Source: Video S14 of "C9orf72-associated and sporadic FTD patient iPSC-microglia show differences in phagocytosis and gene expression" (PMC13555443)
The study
The authors make microglia from induced pluripotent stem cells (iMG) of healthy donors, sporadic behavioural variant frontotemporal dementia (bvFTD) patients and bvFTD patients carrying the C9orf72 hexanucleotide repeat expansion (C9-HRE), and compare the cells' pathology, function and gene expression.

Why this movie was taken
It is one of a set of phagocytosis assays, one per line with and without 24 h prior serum starvation. This one most likely shows C9-HRE line Ftd_5 after starvation (if Video S15, line Ftd_6 without starvation). Cells were given zymosan-coupled pH-sensitive (pHrodo) particles, 62.5 µg/ml, in serum-free medium. Grey is brightfield; red/orange is particle fluorescence, used to report uptake into acidic compartments. Single panel, IncuCyte S3, 20x objective, one image every 30 min; printed clock 0 to 7 h. Field 0.53 x 0.40 mm; scale bar 200 µm.

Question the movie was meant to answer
Does the particle fluorescence change over time, where and when, and does the appearance of the cells change?

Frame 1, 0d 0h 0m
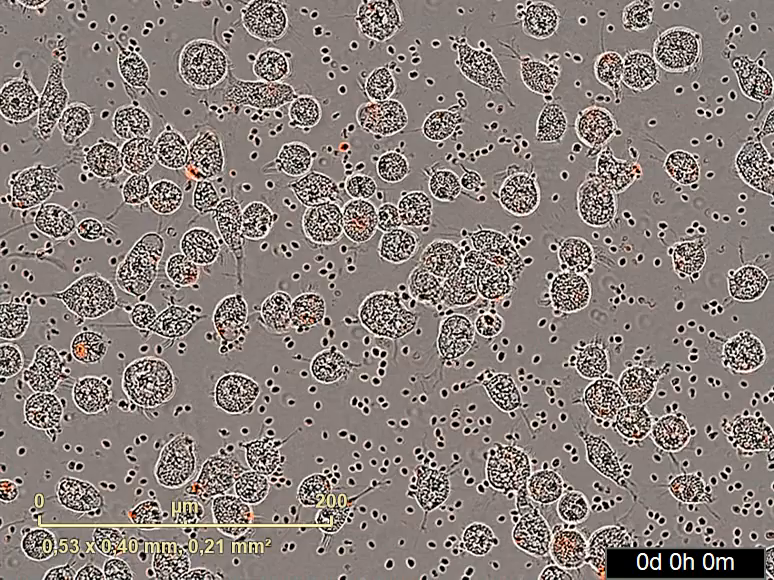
These are human iPSC-derived microglia, professional phagocytes offered zymosan, the β-glucan-rich wall of yeast. In macrophages and microglia generally, Dectin-1 and TLR2 recognise zymosan, actin pushes the membrane around it, and the sealed phagosome acidifies through the V-ATPase as it fuses with endosomes and lysosomes. pHrodo brightens in acid, so its signal reports binding, engulfment and acidification together and cannot by itself say which step limits. C9orf72 protein is known to act in endolysosomal traffic and autophagy, and starvation also engages that pathway, so the assay probes a plausible weak point; the line and treatment here are only inferred.

At the start, most of the meal is uneaten: dark oval zymosan particles lie between the cells, almost all without fluorescence, as expected at near-neutral pH. Others already touch cell margins and fine processes, so capture has probably begun. Most microglia are rounded and granular, many with short, hair-like protrusions, while a minority are spindle-shaped or extend longer processes; several sit in tight clusters. Weak, patchy pHrodo signal appears in a subset of cells, with a few brighter foci. This could be uptake before the first image, though autofluorescence may contribute, so it serves as the baseline for any later rise.

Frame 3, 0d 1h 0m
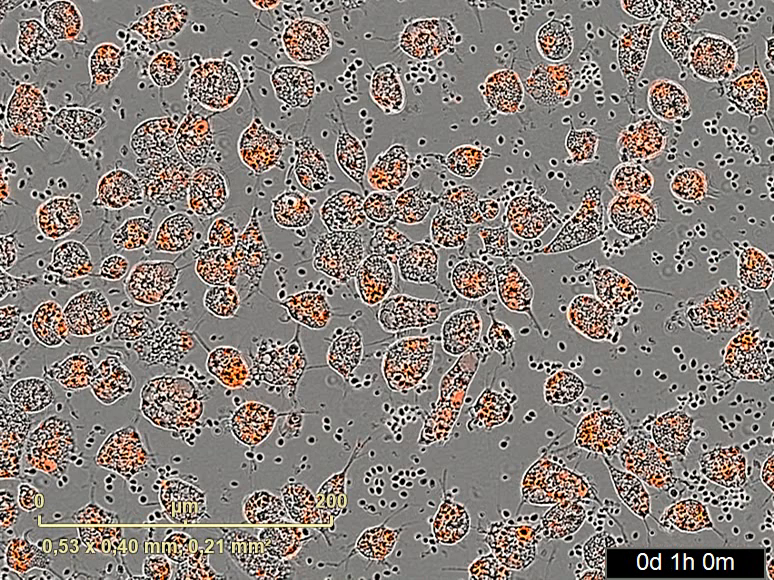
The microglia have swallowed zymosan and acidified it within the first hour. pHrodo signal appears in most cells by 30 min and then spreads to more sites per cell by 1 h, while particles lying free between cells stay dark. That contrast ties the signal to the cells and argues that their phagosomes are acidifying. In macrophages, V-ATPase delivery acidifies phagosomes within tens of minutes, so this speed suggests neither engulfment nor early acidification is grossly blocked; without a control, a partial defect cannot be excluded.

The signal is granular and often concentrated on one side of a cell, probably separate phagosomes gathered near the uptake site or perinuclear lysosomes. Load varies: some cells are packed, while neighbours remain nearly dark. Free particles are more often clumped, and many still touch cell margins, so supply is not yet limiting. Most cells stay rounded, though a few look flatter, with clear vacuoles. Cells shift too much between images to follow each one reliably. The background tint also changed after the first image, making that baseline approximate.

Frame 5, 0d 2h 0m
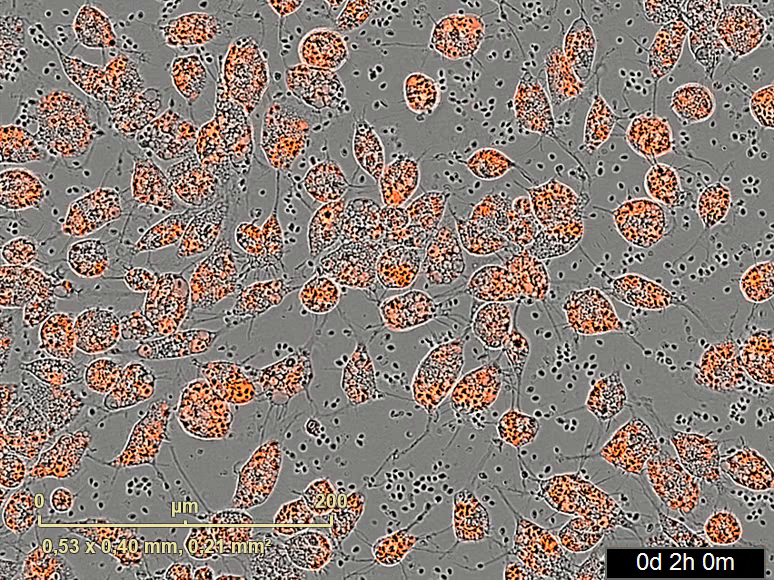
The microglia are still in their fast loading phase: pHrodo signal nearly doubles between 1 and 2 h, a gain close to that of the whole first hour, and in many cells it now fills most of the body rather than one side. New phagosomes, further acidification of older ones and their movement through the cytoplasm could all contribute. Free particles become only somewhat sparser, mainly around the crowded cells, and those left in the gaps stay dark. Continued engulfment therefore probably explains part of the rise, while maturation of meals already bound or swallowed may explain much of the rest; late-settling particles could also hide some uptake.

The cells also change shape: by 2 h more are tapered or angular, with long, thin, sometimes branched processes reaching across cleared ground. Dectin-1 signalling is known to drive actin remodelling, so these may be foraging extensions, but some could be retraction fibres left by moving cells. Several cells have joined the central clusters, where some flatter, granular cells remain weakly fluorescent. These may have eaten less or acidified less; the signal cannot separate the two.

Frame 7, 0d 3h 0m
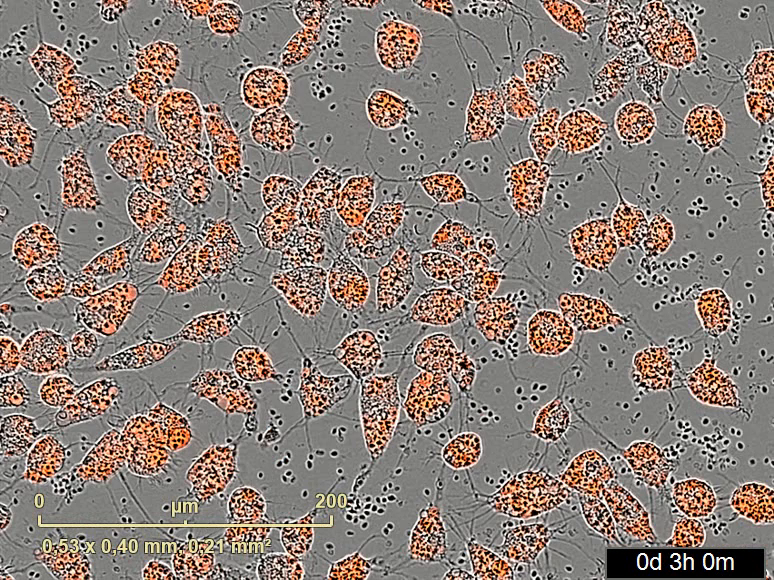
The microglia keep loading acidic compartments, but the pHrodo rise is now gradual and mostly evens out differences between cells. By 3 h several previously weak cells in the central clusters carry signal through much of their bodies and have firmer outlines; a few, such as the flat cells near the upper edge, still lag. This fits late feeding or slower phagosome maturation, which the probe cannot separate. Particles remain in the gaps and beside many cells, so local supply is not exhausted, although crowded areas are nearly cleared.

Many cells are compact again, with fine, straight processes radiating from them, so the tapered shape at 2 h was partly transient. One tapered cell right of the central cluster rounds up by 2 h 30 min with a thin strand left at its former tip, which supports retraction fibres there. Nearby, three well-loaded cells come into contact and stay together beside gathered zymosan. Some cells contain smooth, fluorescent vacuoles, possibly enlarged phagolysosomes, though overlying signal could mimic this.

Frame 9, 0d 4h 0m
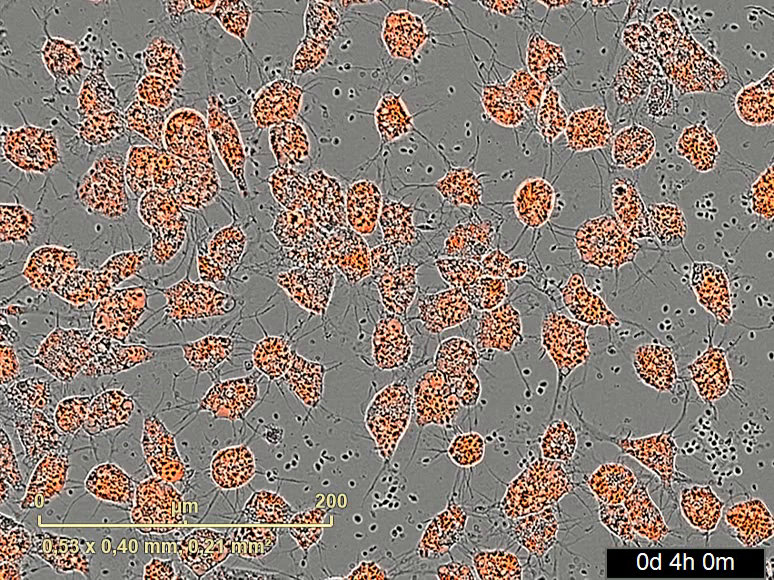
The microglia are now running down the meal: free zymosan falls clearly while pHrodo signal rises little, so the population has moved from rapid loading toward processing, though uptake continues. Particles gathered beside the three touching cells at right are nearly gone by 4 h, as are those near the lower-left cluster; a large patch at lower right survives beside only a few cells. Remaining uptake is therefore probably limited partly by access. The flat cells near the upper edge remain weak, so their lag is more than a brief delay.

The cells stay motile despite their load. The lower-left cluster loosens, and two joined spindle cells draw apart, one shortening against a flat neighbour with a thin strand left between them. In a few cells, smooth fluorescent vacuoles persist across the hour, strengthening the case for enlarged phagolysosomes. A brighter, rounded body packed with dark particles stays with one elongated cell; it may be a large phagosome or a small overlapping cell. No widespread blebbing or detachment suggests toxicity.

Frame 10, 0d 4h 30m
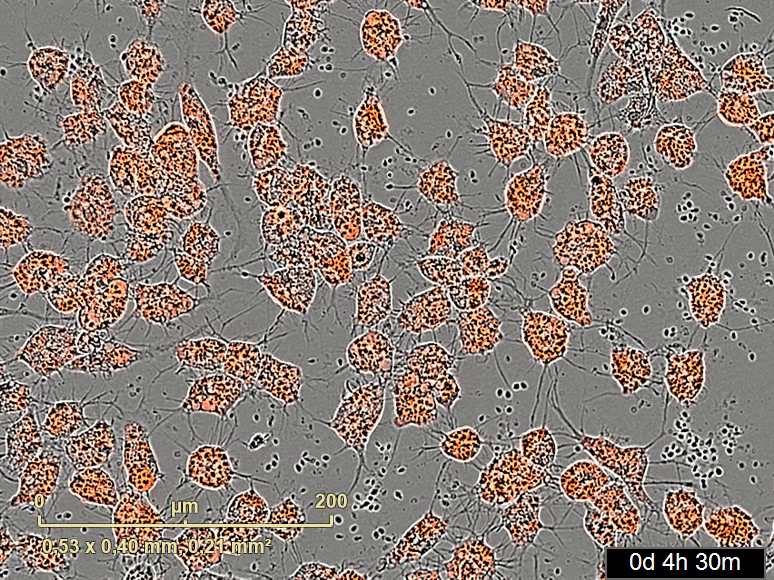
The microglia have reached a near plateau: over this half hour pHrodo signal does not rise, and most free zymosan stays where it was, including the dark patch at lower right and the scattered particles at upper right. The signal in fact reads about 13% lower, but the dip appears in all parts of the field at once while cell granules look slightly sharper, so a focus change is likelier than a sudden loss of acidity. A balance between slow uptake and dye loss or degradation could also keep the signal flat.

The cells are still remodelling. A brightly loaded, rounded cell right of the central clusters becomes tapered and extends a blunt end toward the group above it, while a cell of that group moves down to meet it. Its dimming is close to that of the whole field, so it need not mean that the load has spread through a thinner body. A nearby tapered cell shortens, its rounded knob now against a large, well-loaded neighbour, and a four-cell group draws together lower left of centre. In the upper-right group, one weak cell is now flat and star-shaped, so poor loading does not mean immobility.

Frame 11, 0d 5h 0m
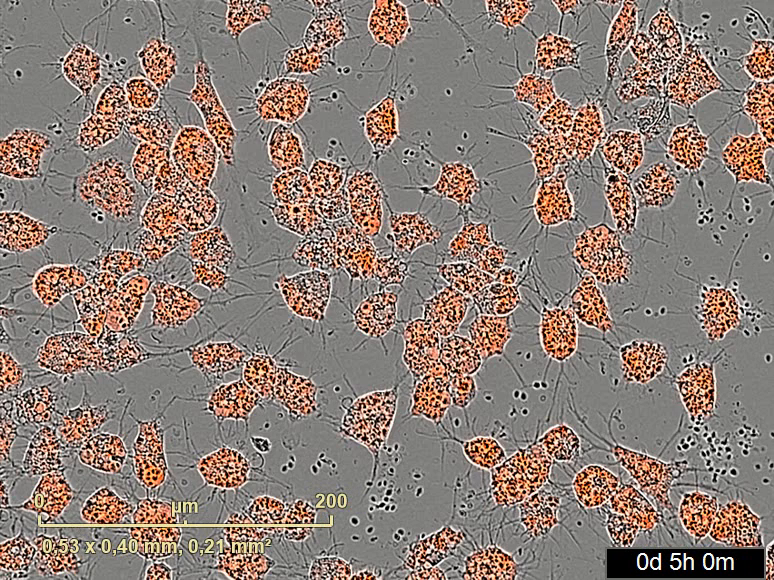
The microglia keep clearing zymosan while their acidic load holds, so the plateau does not mark a loss of function. pHrodo signal recovers from the dip at 4 h 30 min to slightly above its 4 h level, which supports a focus effect behind that dip, and free zymosan thins by roughly a third. On the less crowded right, the cells are still meeting food: one loaded cell now has particles gathered along its margin, and its neighbour below reaches the edge of the large uneaten patch. Particles at these two sites remain dark, so this shows contact, not uptake, but it supports access as one limit.

The blunt-ended cell right of the central clusters now joins the group above it, completing the approach seen earlier, and that group is more compact. The central groups also rearrange, with one cell separating from the left cluster while others pack together below. Such contacts could come from adhesion, attraction or chance encounters. The neighbouring cell's rounded knob smooths into a tapered end, making it more likely part of that cell than a separate body.

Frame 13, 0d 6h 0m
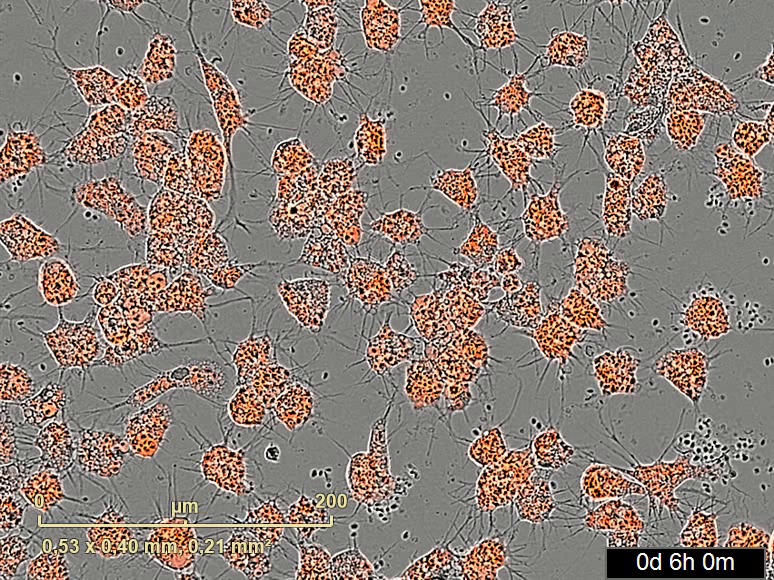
The microglia hold a near-plateau in pHrodo signal, yet they still hunt and capture zymosan, so the plateau does not mean feeding has stopped. A triangular cell below the central clusters elongates by 5 h 30 min, then reaches the particle patch beneath it by 6 h, its rounded body beside gathered zymosan and a long tail behind. Another cell, above the clusters, collects free particles along one margin at 5 h 30 min; they are no longer visible outside it at 6 h, which suggests engulfment. Such late meals probably add little to an already large acidic load.

At lower right, a tapered cell now stretches into the large patch, whose particles are drawn closer together but stay dark. The compact group right of the upper centre breaks apart, so its contacts were transient and not stable adhesion. A weakly loaded cell at lower left appears to travel tens of micrometres, becoming long and thin, again showing that low load does not prevent movement.

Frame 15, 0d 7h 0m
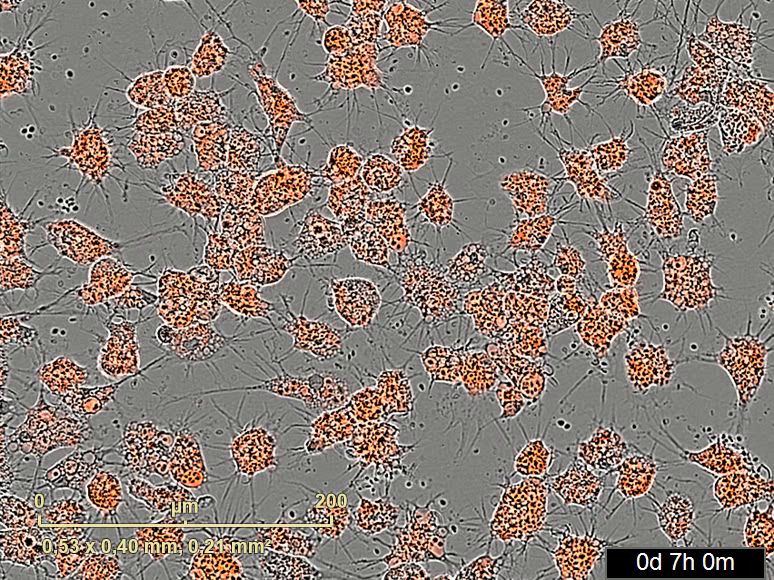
The microglia finish most of the food still within reach, but pHrodo signal no longer holds: it slips by about 10% between 6 and 7 h, even in the part of the field seen at both times. Dye degradation or quenching, less acidic phagosomes or spreading of the cells could each lower it; a focus dip of similar size came earlier, so the fall is only moderately certain. By 6 h 30 min the large lower-right patch has shrunk as its neighbours move in, and particles around one rounded cell at right and beneath another above it are mostly gone. Uptake machinery therefore still works, and access probably limited those leftovers. The 7 h field is offset, so the right edge cannot be followed fully.

The cells also vacuolate. Clear, rounded vacuoles are conspicuous at lower left and beside the central cluster, where a cell well loaded at 6 h 30 min appears spread, paler and fringed with vacuoles at 7 h. The weakly loaded, vacuole-rich cell at lower left travels toward the four-cell group with a long tail trailing, and the elongated cell that fed below the central clusters appears to join that same group.

Over 7 h, then, pHrodo signal rises early, plateaus, dips slightly and stays cell-bound, while the cells remain motile without widespread blebbing or detachment. Gross uptake and acidification work; a partial C9-HRE or starvation effect needs the control lines.

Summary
Microglia capture zymosan at the cell surface, enclose it by actin-driven engulfment and acidify the phagosome, which brightens pHrodo. At 0 h, rounded cells sit among plentiful dark particles, and only a subset carry weak signal. Most are labelled by 30 min; signal nearly doubles again from 1 to 2 h, reaching about 85% of its later peak and filling many cell bodies. Loading then slows, partly as lagging cells catch up, and is near plateau at 4–5 h, apart from a brief field-wide dip at 4 h 30 min that is probably focus. Free zymosan falls by more than half between 2 and 4 h and is scarce by 7 h. Capture continues late, because cells collect particles at their margins at 5–6 h and most of the large leftover patch is gone by 7 h, so late feeding seems limited partly by access to food. Signal slips by about 13% from 5 to 7 h as some cells pale and vacuolate. Throughout, the cells move, join and leave groups, and many end with fine radiating processes. The plateau probably reflects a shrinking meal, perhaps balanced by dye degradation or quenching, with no sign of a widespread collapse of acidity.

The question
Yes, particle fluorescence changes: it rises mainly between 0 and 2 h, increases slightly to 4–5 h, then falls a little by 7 h. It appears inside or against the microglia, while free particles stay dark (compare 0, 2 and 4 h). The cells change from mostly round to tapered, angular or spiny, many with vacuoles, without widespread blebbing or detachment (0, 2 and 7 h). The movie answers when, where and appearance clearly, but amount only partly: background and focus shift, the field is offset, and binding, uptake and acidification are not separated. Three companion wells of unverified identity show a similar early rise, so no gross defect stands out here. It cannot answer whether C9-HRE or starvation alters them, because line and treatment are inferred and no control is matched. The expected effect is uncertain: one study found less uptake of pH-sensitive zymosan in C9orf72 iPSC microglia than in isogenic controls (PMC10121169), whereas another found no loss of amyloid or synaptoneurosome uptake (PMC10279871).

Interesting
1. Some flat or elongated cells remain weakly loaded, including one in the upper-right group (4–7 h) and a motile, vacuole-rich cell at lower left. They may form a low-uptake or slowly acidifying state. The difference is fairly certain, the cause is not; flat cells may also look dimmer. Pairing pHrodo with a pH-insensitive zymosan label and Dectin-1 staining would separate these.

2. Smooth vacuoles, some fluorescent, are conspicuous in several cells by 7 h, as total signal slips; the three companion wells hold their signal from 5 to 7 h. The vacuoles may be enlarged phagolysosomes, possibly from slow membrane recycling, and the slip may be dye loss or falling acidity; moderate confidence at most, since focus causes dips of similar size. LAMP1 and PIKfyve-activity imaging, a pH-insensitive label, and isogenic and no-zymosan controls would test this and any C9orf72 role.

3. Fine radiating processes become prominent mainly by 3–4 h, while food is still falling, and persist to 7 h. They could be searching filopodia or retraction fibres; the change is clear, its function uncertain. Faster actin imaging, fresh particles added late, and particle-free serum-free wells would distinguish foraging from culture effects.

